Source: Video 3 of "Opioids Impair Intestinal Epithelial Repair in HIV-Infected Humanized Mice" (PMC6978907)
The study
The authors ask how opioids and HIV affect the lining of the gut, using humanized mice, patient tissue and organoids grown from mouse small-intestinal crypts. Organoids come from wild-type mice or from Tg26 mice, which carry an HIV-1 transgene lacking gag and pol, and are given saline or morphine (1 µM in culture).

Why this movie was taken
It is one of four live-imaging movies of the crypt organoid cultures. The file has no descriptive caption; by file order it is probably Tg26 with saline, but the genotype and treatment are not confirmed. Isolated crypts were embedded in Matrigel with growth-factor medium and filmed in an IncuCyte. The image is a single greyscale transmitted-light panel with no fluorescent marker. The field is labelled 1.00 x 1.00 mm, with a 200 µm scale bar. The printed clock runs from day 0, 0:00 to day 5, 0:00, in 32 frames.

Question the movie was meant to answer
How do the size and shape of the organoids in this culture change, if at all, over five days?

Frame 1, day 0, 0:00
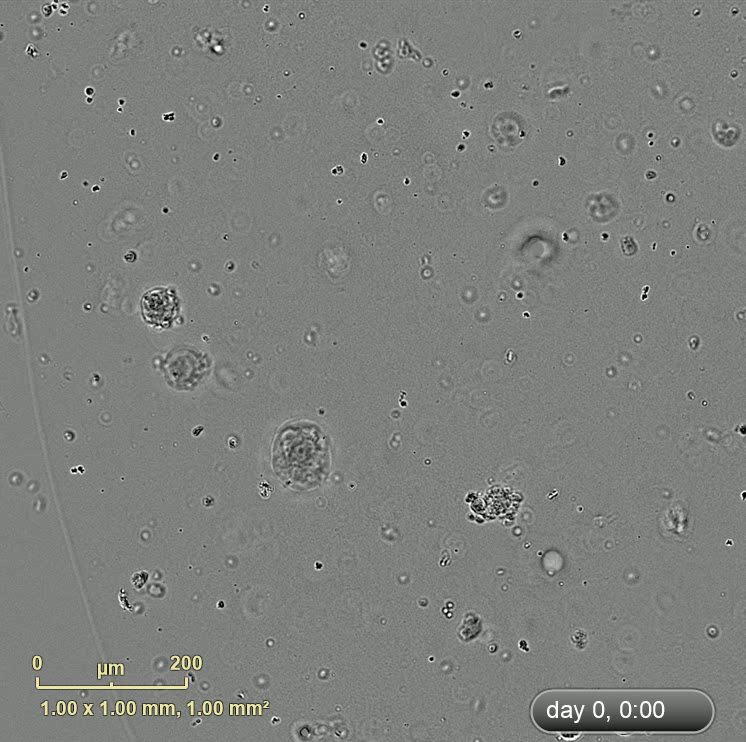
Small-intestinal crypts are the stem-cell pockets of the gut lining: Lgr5+ stem cells sit between Paneth cells, which supply Wnt, EGF and Notch signals, and their progeny become absorptive and secretory cells. In Matrigel with growth factors, isolated crypts in other work reseal into hollow spheres with the apical side facing inward, then push out crypt-like buds where Paneth cells re-establish a niche, while spent cells are shed into the lumen. Organoid size and budding therefore report whether stem-cell division and niche formation outpace cell loss, the balance that HIV-1 proteins or morphine might shift. Without a confirmed genotype or treatment, this culture cannot be assigned to either.

At the start, the epithelium is in compact, unbudded pieces. The largest, roughly 80 by 95 µm, already has a smooth, continuous outer border around a granular centre, suggesting a resealed epithelium with shed cells or a small lumen inside. A neighbour of about 60 µm has a similar rim with a few loose cells attached. Two rougher, grainy clusters lack that clear border and may be dying or poorly sealed fragments. The many single cells and specks are probably dissociation debris, and other fragments lie at different depths in the gel, out of focus.

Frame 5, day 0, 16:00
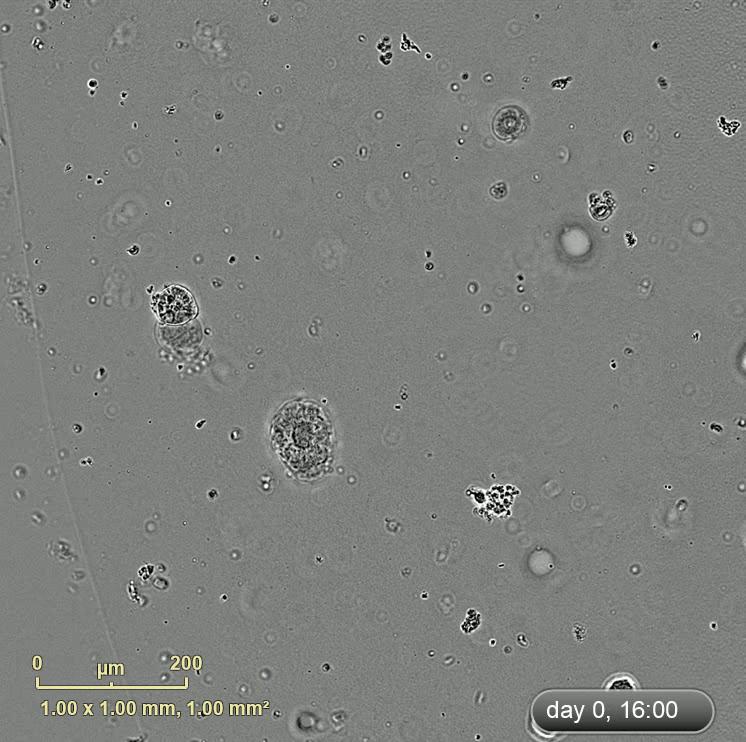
The surviving crypts are consolidating into closed epithelia and beginning to enlarge, with no budding yet. The largest elongates to roughly 85 by 110 µm, lengthening gradually after 4 h, and cells arrayed radially around a small centre suggest polarised columnar epithelium facing a narrow lumen. Division, cell spreading and fluid entry could all contribute, and the shift in focus makes the exact gain uncertain.

The two smaller neighbours draw together, their centres closing from about 90 to 40 µm, until they touch or overlap at different depths. Cell traction on the Matrigel or local gel movement could bring them together; intestinal organoids can fuse in other work, but both outlines persist here. Loose cells end up on the lower organoid's trailing side, so they were probably shed or never incorporated. The upper one shows a smooth rim from 4 h, so my earlier reading of it as possibly dying was wrong. The other grainy cluster remains loose, rounded cells, consistent with failed sealing or death.

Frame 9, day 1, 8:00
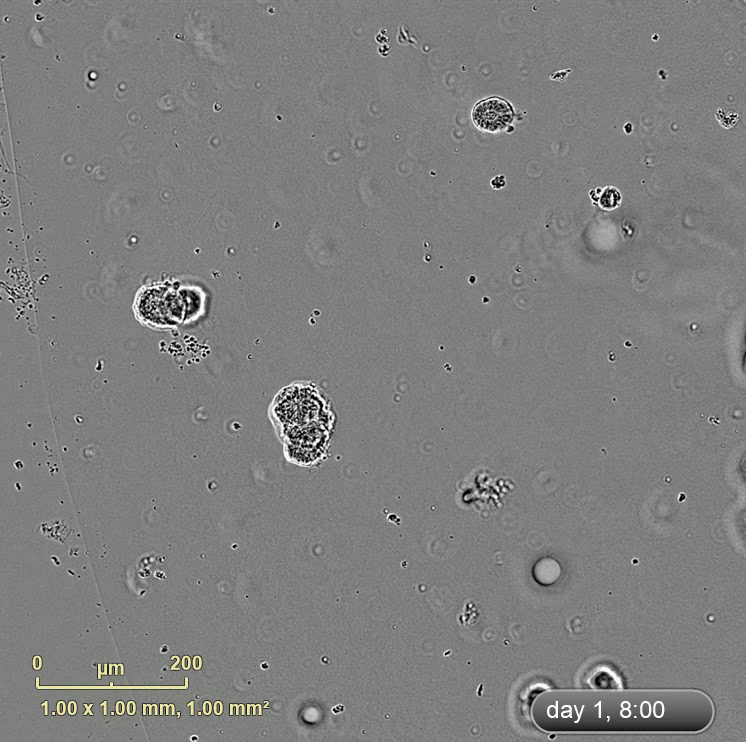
The largest organoid reshapes more than it grows. Its outline stays near 85 by 115 µm, but a shallow indentation at day 0, 20:00 gives way by day 1, 0:00 to a distinct lobe at one end, and a waist now separates two lobes. This could be early crypt budding, in which, in other work, Paneth cells set up a new niche and apical constriction bends the epithelium. Division without much lumen swelling would fit, but the lobe lies at a different depth, so folding or rotation of an uneven body could also reveal it.

The touching pair swivel around each other until they sit side by side, both outlines intact, so fusion is not evident. The loose cells stay behind, which weakens my gel-movement explanation and favours movement by the epithelia themselves, probably through traction on matrix and neighbour. A separate organoid also shifts about 20 µm and widens from about 47 to 58 µm. The loose grainy cluster still forms no epithelium.

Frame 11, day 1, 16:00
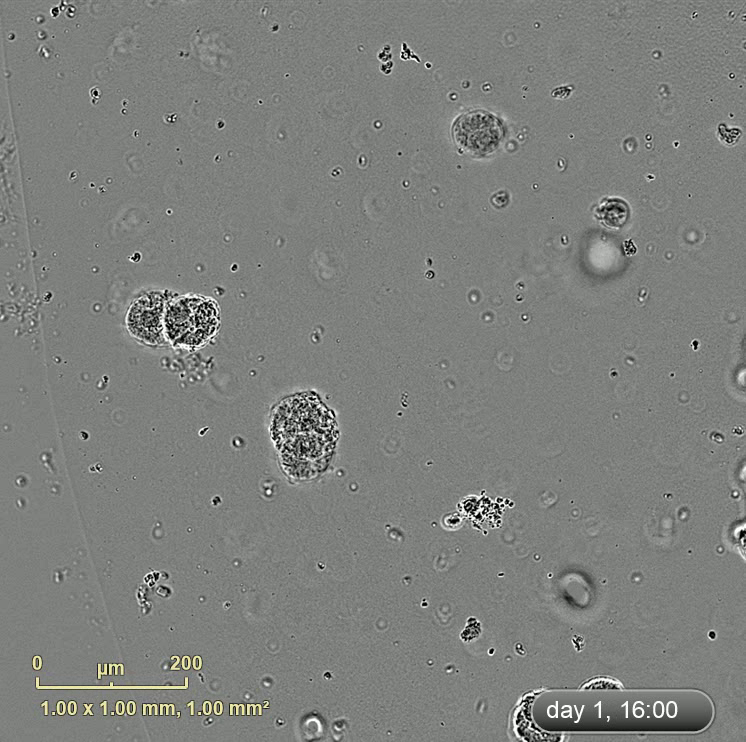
The organoids are entering a modest growth phase while still rounded, so no crypt bud has been established. The touching pair's combined span rises from about 98 to 113 to 127 µm, partly because they overlap less. The rise begins before the focus changes, so refocusing alone cannot explain it. Stem-cell and progenitor division probably adds epithelium, though lumen fluid could contribute; no divisions or clear lumen are resolved. Their shared boundary persists, so fusion still is not evident.

The largest organoid enlarges slightly, to roughly 94 by 124 µm, while its waist becomes shallower. My earlier suggestion of early budding is therefore weakened: folding, rotation or an uneven seal fits better, although the new focal plane may hide part of the crease.

The separate upper organoid migrates another 20 µm or so relative to nearby debris, consistent with traction on the matrix. Its apparent widening to 70 µm appears only with the focus change, so that gain is uncertain. The grainy cluster remains loose.

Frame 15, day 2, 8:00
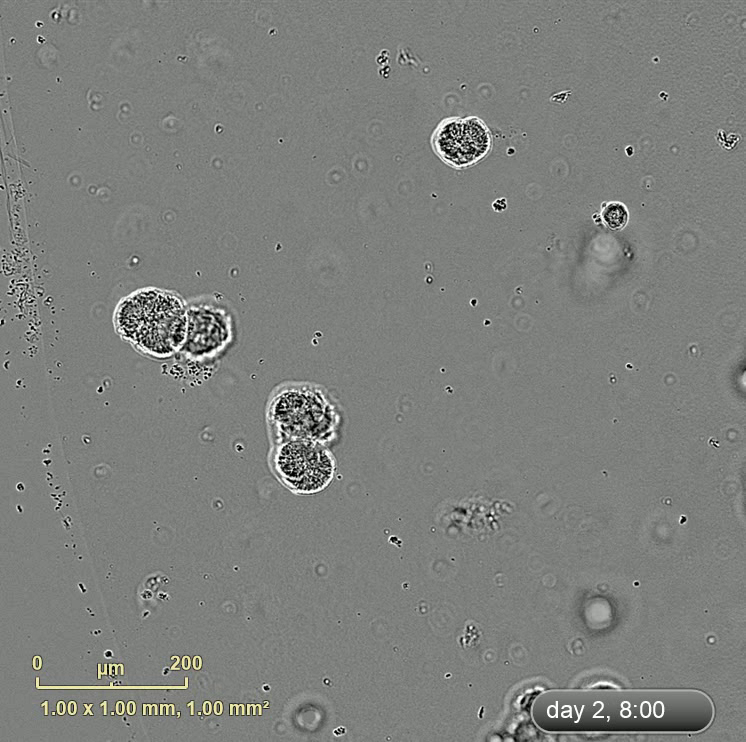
The organoids are now in sustained growth, probably because stem cells and progenitors are dividing faster than cells are lost, although fluid entry may add to it and no divisions are resolved. Growth persists at a similar focus from day 1, 20:00: the touching pair's span rises from about 138 to 159 µm and its larger member widens from about 84 to 98 µm. A visible boundary still argues against fusion.

The largest organoid lengthens from about 115 to 150 µm over those 12 h as its waist deepens between two lobes of similar width. I was wrong to read the crease as fading. The bright border crossing the waist suggests two apposed epithelia, perhaps once overlapping in depth, although early crypt budding remains possible. Concentric texture in the lower lobe at day 2, 0:00 hints at a small lumen.

The upper organoid moves another 20 µm or so, leaving specks behind, and gains a shallow notch. Its radial striations fit columnar cells around a narrow lumen. The grainy cluster stays unorganised.

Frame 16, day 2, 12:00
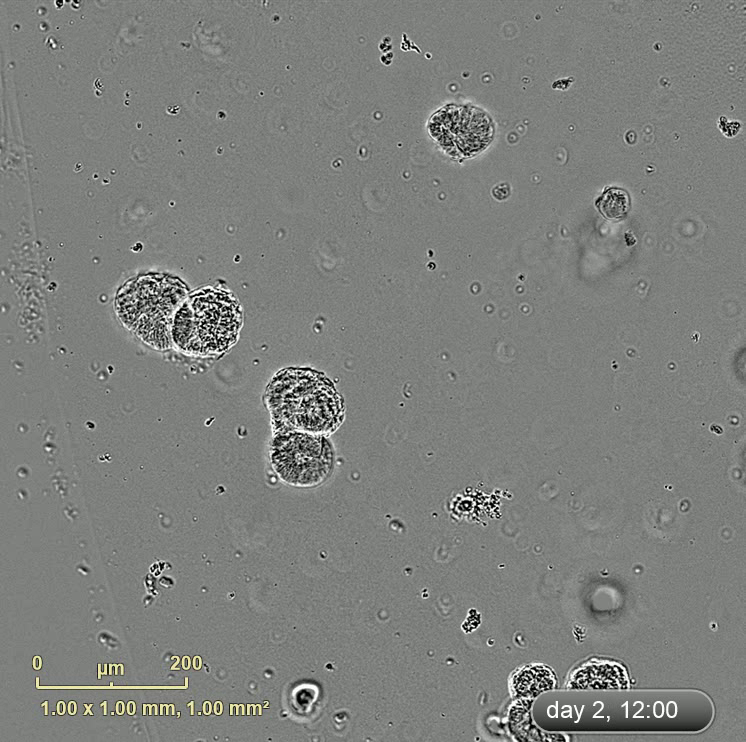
The organoids show at most modest further growth over these 4 h, and the new focal plane mainly clarifies how their epithelia are arranged. The touching pair's span rises from about 160 to 172 µm and the largest organoid lengthens from about 150 to 160 µm. This continues the earlier trend and fits ongoing progenitor division, but refocusing could account for much of the increase.

In the pair, the smaller member is now sharp and about 95 µm wide, with one outline visible across the other. Two intact epithelia therefore overlap at different depths, so its earlier size was underestimated. In the largest organoid, the complete border at the waist favours two apposed bodies, although tissue along one flank may bridge them and budding is not excluded.

The upper organoid's notch is no longer evident, so it was probably not a bud. It barely moves relative to debris; its migration has paused. The grainy cluster, now sharper, remains loose granules without an epithelium.

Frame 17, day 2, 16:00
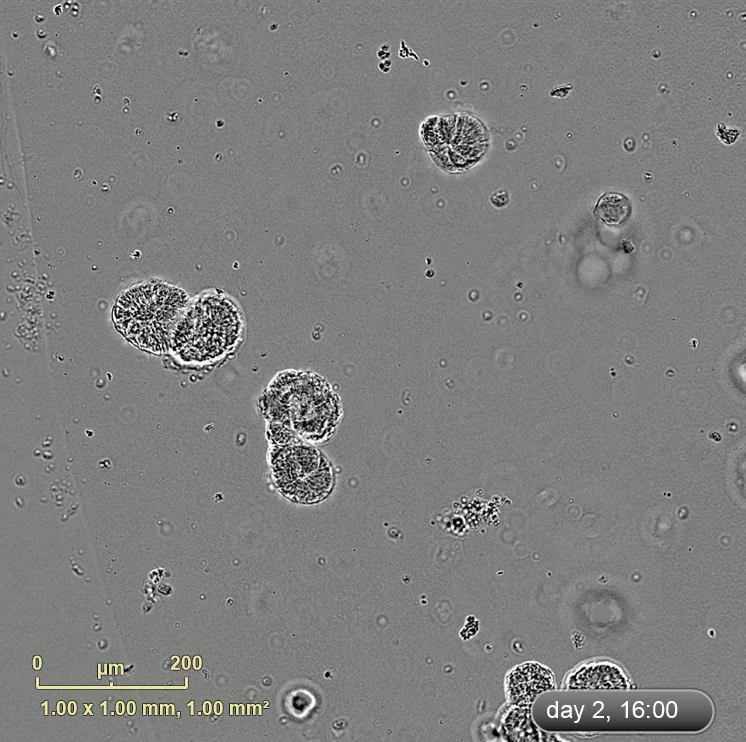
The largest organoid is elongating and folding, which now favours early crypt budding over two merely apposed bodies. It lengthens from about 160 to 180 µm, with the lobes drawing apart while a small neck of tissue joins them along one flank, and a new crease marks off a side lobe on the upper body. So much lengthening in 4 h probably includes bending, rotation or unfolding as well as division. In the lower lobe, cells radiate from a bright central streak, consistent with columnar epithelium around a slit-like lumen.

The upper organoid is similar in size, about 80 by 95 µm, but clefts now converge on a notch in its edge. Dismissing that notch was therefore premature: the epithelium may be folding into buds, although the changing focal plane could reveal pre-existing folds.

Beside the small rough body at the upper right, an out-of-focus body at another depth now resolves into three rounded lobes; it looked like a single pale sphere at day 1, 20:00. It is probably an organoid already budding, or several that overlap.

The pair's span rises only from about 172 to 179 µm. One member now shows radially arranged cells, and both outlines persist, so fusion remains unsupported.

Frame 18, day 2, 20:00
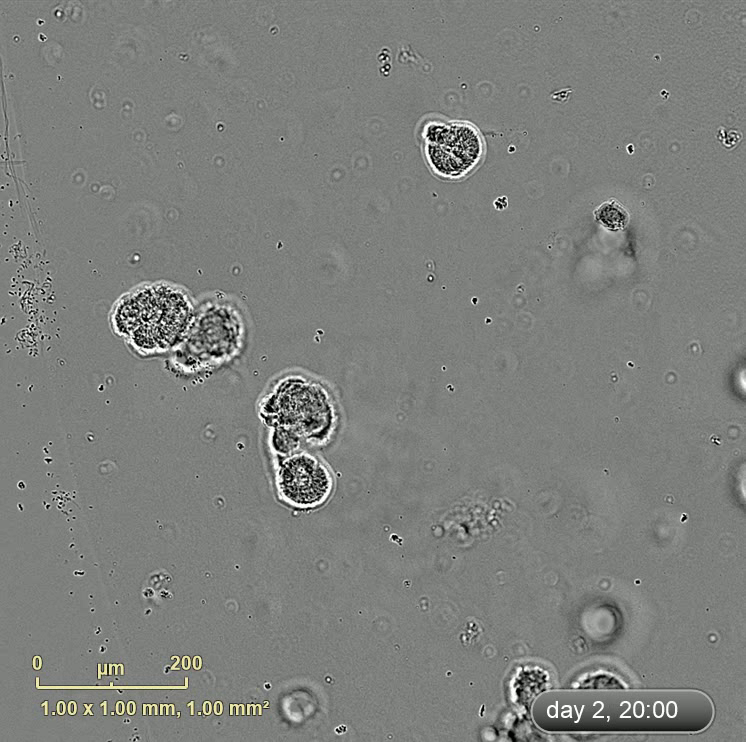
The organoids mainly show their folds more clearly over these 4 h, with no convincing overall growth. The largest stays about 180 µm long, but its lower lobe now stands out as a rounded body, with cells ringed around a small bright centre. This fits columnar epithelium around a narrow lumen seen in cross-section, where a slit appeared before. A small knob of tissue still joins the lobes along one flank, so a bud on a neck remains plausible, but tissue continuity and a Paneth-cell niche cannot be confirmed.

The upper organoid now has a small lobe set off by indentations, supporting real folding and possibly early budding. Its apparent narrowing, from about 94 to 78 µm, coincides with a new focal plane and is not good evidence of contraction or cell loss. In the touching pair, the sharper member gains a scalloped edge, while the boundary between them persists. The grainy cluster is out of focus, so its state cannot be judged.

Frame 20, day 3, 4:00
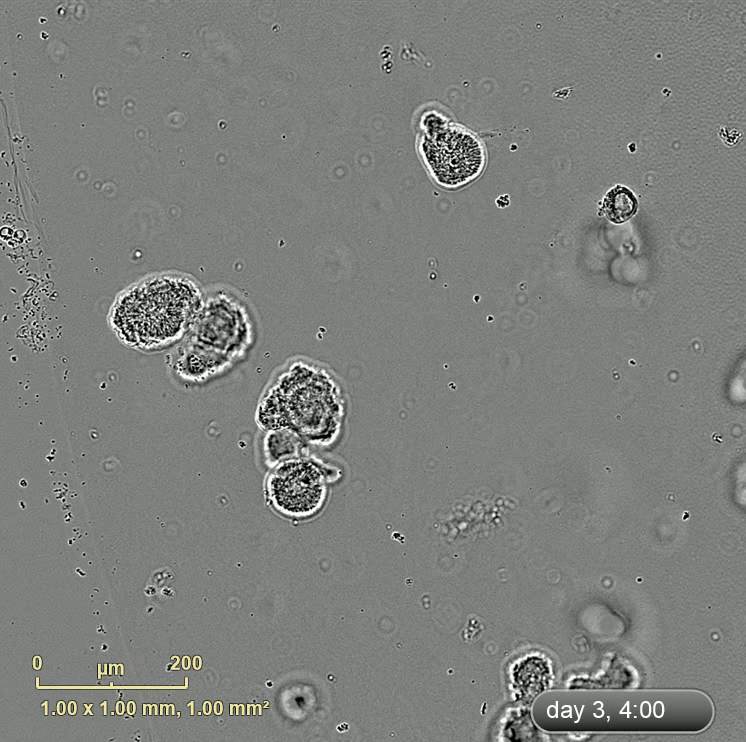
The organoids are growing again, and some now push out small lobes, the clearest in-focus sign so far of early crypt budding. The upper organoid's lobe, previously inside its outline, bulges out by day 3, 0:00 and then projects as a knob on a constricted base. Stepwise emergence from one spot fits progenitor division with epithelial bending, though a Paneth-cell niche is unseen and an extruded cell clump is possible.

The largest organoid lengthens from about 180 to 208 µm as its upper body and the tissue knob at the neck enlarge. A thin side projection on the lower lobe appears only at day 3, 4:00, so it could be a cell protrusion or tissue turning into view.

In the touching pair, one member smooths into an oval about 120 µm long, so its scalloped edge did not mark stable buds. Its neighbour shows a speckled end lobe behind a cleft. The specks sit exactly where the loose cells were left on the first day, so the lobe is probably spreading over or under those cells; they need not be cells dying inside it. A small rough body at the upper right becomes ring-like around a clear centre, suggesting a lumen, while the grainy cluster stays loose.

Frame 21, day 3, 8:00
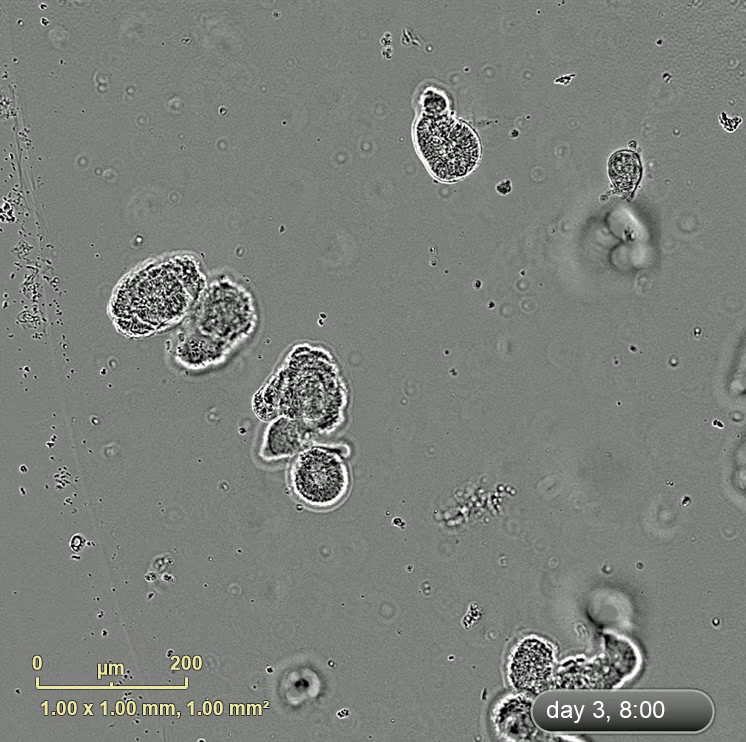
The organoids keep growing while they reshape and move, each adding roughly 10% to its outline area in these 4 h, probably through progenitor division outpacing cell loss. The upper organoid pushes its knob further out, lengthening from about 118 to 135 µm, and the knob is now a rounded lobe about 40 µm wide on a narrow base. Continued emergence fits progenitor division plus epithelial bending, so early budding is better supported, though no Paneth-cell niche can be seen.

In the largest organoid, the lower lobe shifts sideways by nearly 30 µm without enlarging and shows a complete round outline. The neck tissue stretches into an angular wedge, as if under tension, and the thin projection now seems to arise beside it. I therefore withdraw my preference for the lobe being a bud: a separate, adhering organoid now fits at least as well.

The pair's oval member gains internal creases, possibly folds, though focus could reveal them. The small ring-like body moves about 25 µm, leaving specks behind, but its clear centre disappears, weakening my lumen reading. The grainy cluster stays loose.

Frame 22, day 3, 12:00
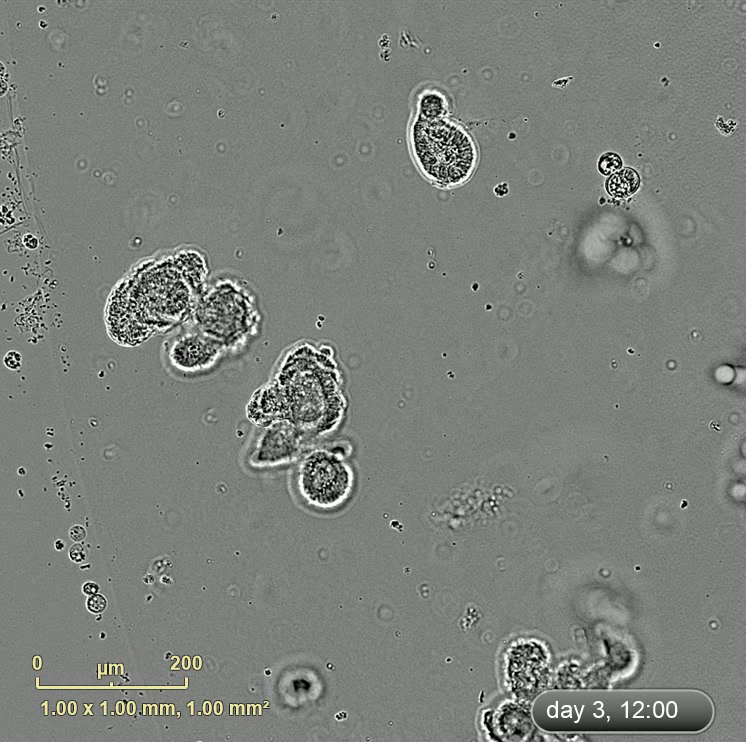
The organoids keep growing, by roughly 8 to 10% in outline area, as their side lobes become better defined. In the touching pair, the end lobe that spread across the loose cells rounds into a body about 65 µm wide on a narrowed base, and its neighbour gains a knob beyond a crease. On the largest organoid, a flank lobe also bulges further. Progenitor division with epithelial bending could explain these changes, but lobes could also be separating. The thin projection beside the lower body becomes a short, rounded knob, consistent with a retracting protrusion, though rotation is possible.

The upper organoid lengthens only slightly and keeps its knob. Its sharper radial striations support columnar epithelium around a narrow lumen.

The small teardrop-shaped body becomes two touching spheres, about 33 and 46 µm wide, with little apparent change in total volume. Fission or rounding up of a cell cluster fits better than growth; viability is unknown. Rounded, granular cells, some paired, become numerous along the gel's debris line, where the first few had appeared by day 3, 4:00; they may have rounded up or drifted in.

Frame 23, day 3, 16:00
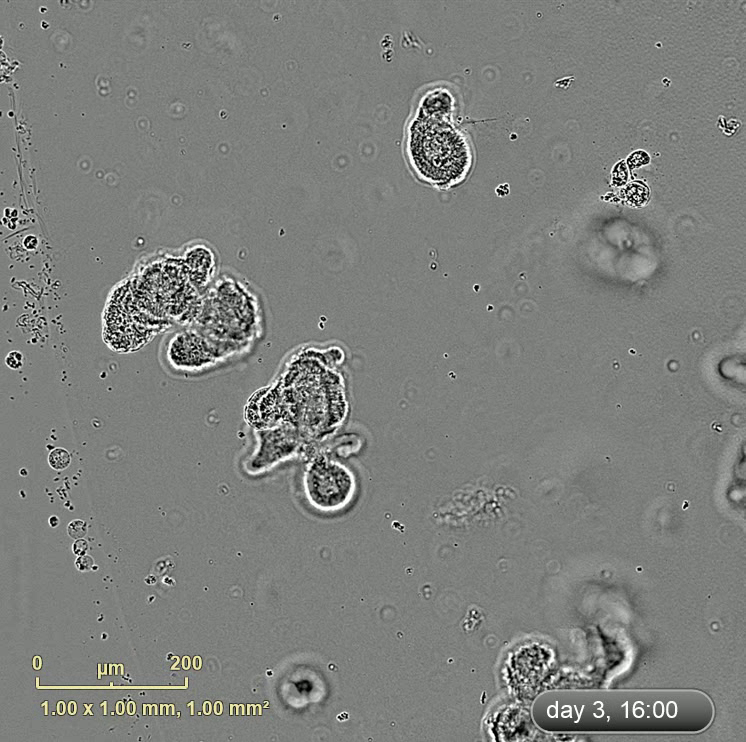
The organoids add and reshape lobes while still growing, by about 10% in outline area for the touching pair and slightly less for the others. In the pair, the oval member's creased end becomes a rounded lobe about 40 µm wide on a narrowed base, consistent with progenitor division and epithelial bending. Its neighbour's end lobe now joins broadly to the main body, weakening my suggestion that it was separating.

The upper organoid keeps its length, but its lobe's base widens. This argues against pinching off, while concentric texture in the main body fits a narrow lumen. In the largest organoid, the neck wedge extends to a sharper point and the small knob elongates again, so simple retraction no longer fits.

The small two-sphere body becomes one sphere and two bent bodies beside granular fragments. Division, regrouping or fragmentation could explain this. Round cells along the debris line also rearrange while nearby specks stay put, suggesting motile, possibly non-epithelial cells, though local drift or detachment remains possible.

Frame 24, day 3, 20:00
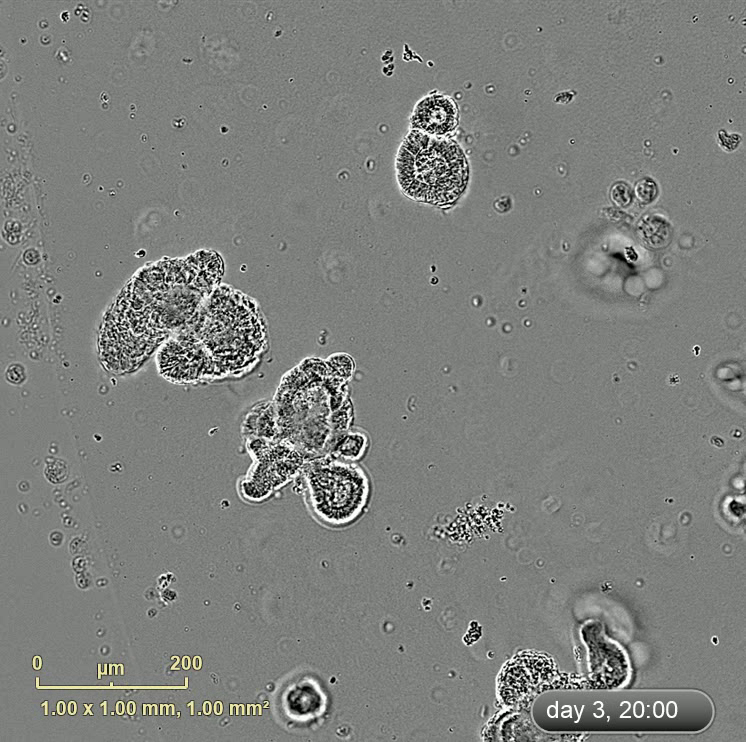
The organoids keep growing and branching, and several lobes now look like budding crypts. The upper organoid lengthens by roughly 15 µm and its lobe widens from about 45 to 64 µm, with cells arranged radially around a small bright centre. This fits columnar epithelium around its own narrow lumen, so an extruded cell clump is unlikely. A sharp cleft now crosses its base, so my argument against pinching off was premature; the new focal plane may explain part of its sharpness and the apparent gain.

In the largest organoid, the wedge becomes a branched arm with rounded ends, and lobes enlarge around a paler centre, probably a lumen with shed cells. The lower body swells and tapers toward the neck, which makes a stalked bud more plausible again, though continuity is unproven.

One lobe of the touching pair shows radial cells behind a cleft, consistent with crypt budding. The small bent bodies round up into separate spheres, while the grainy cluster stays unorganised.

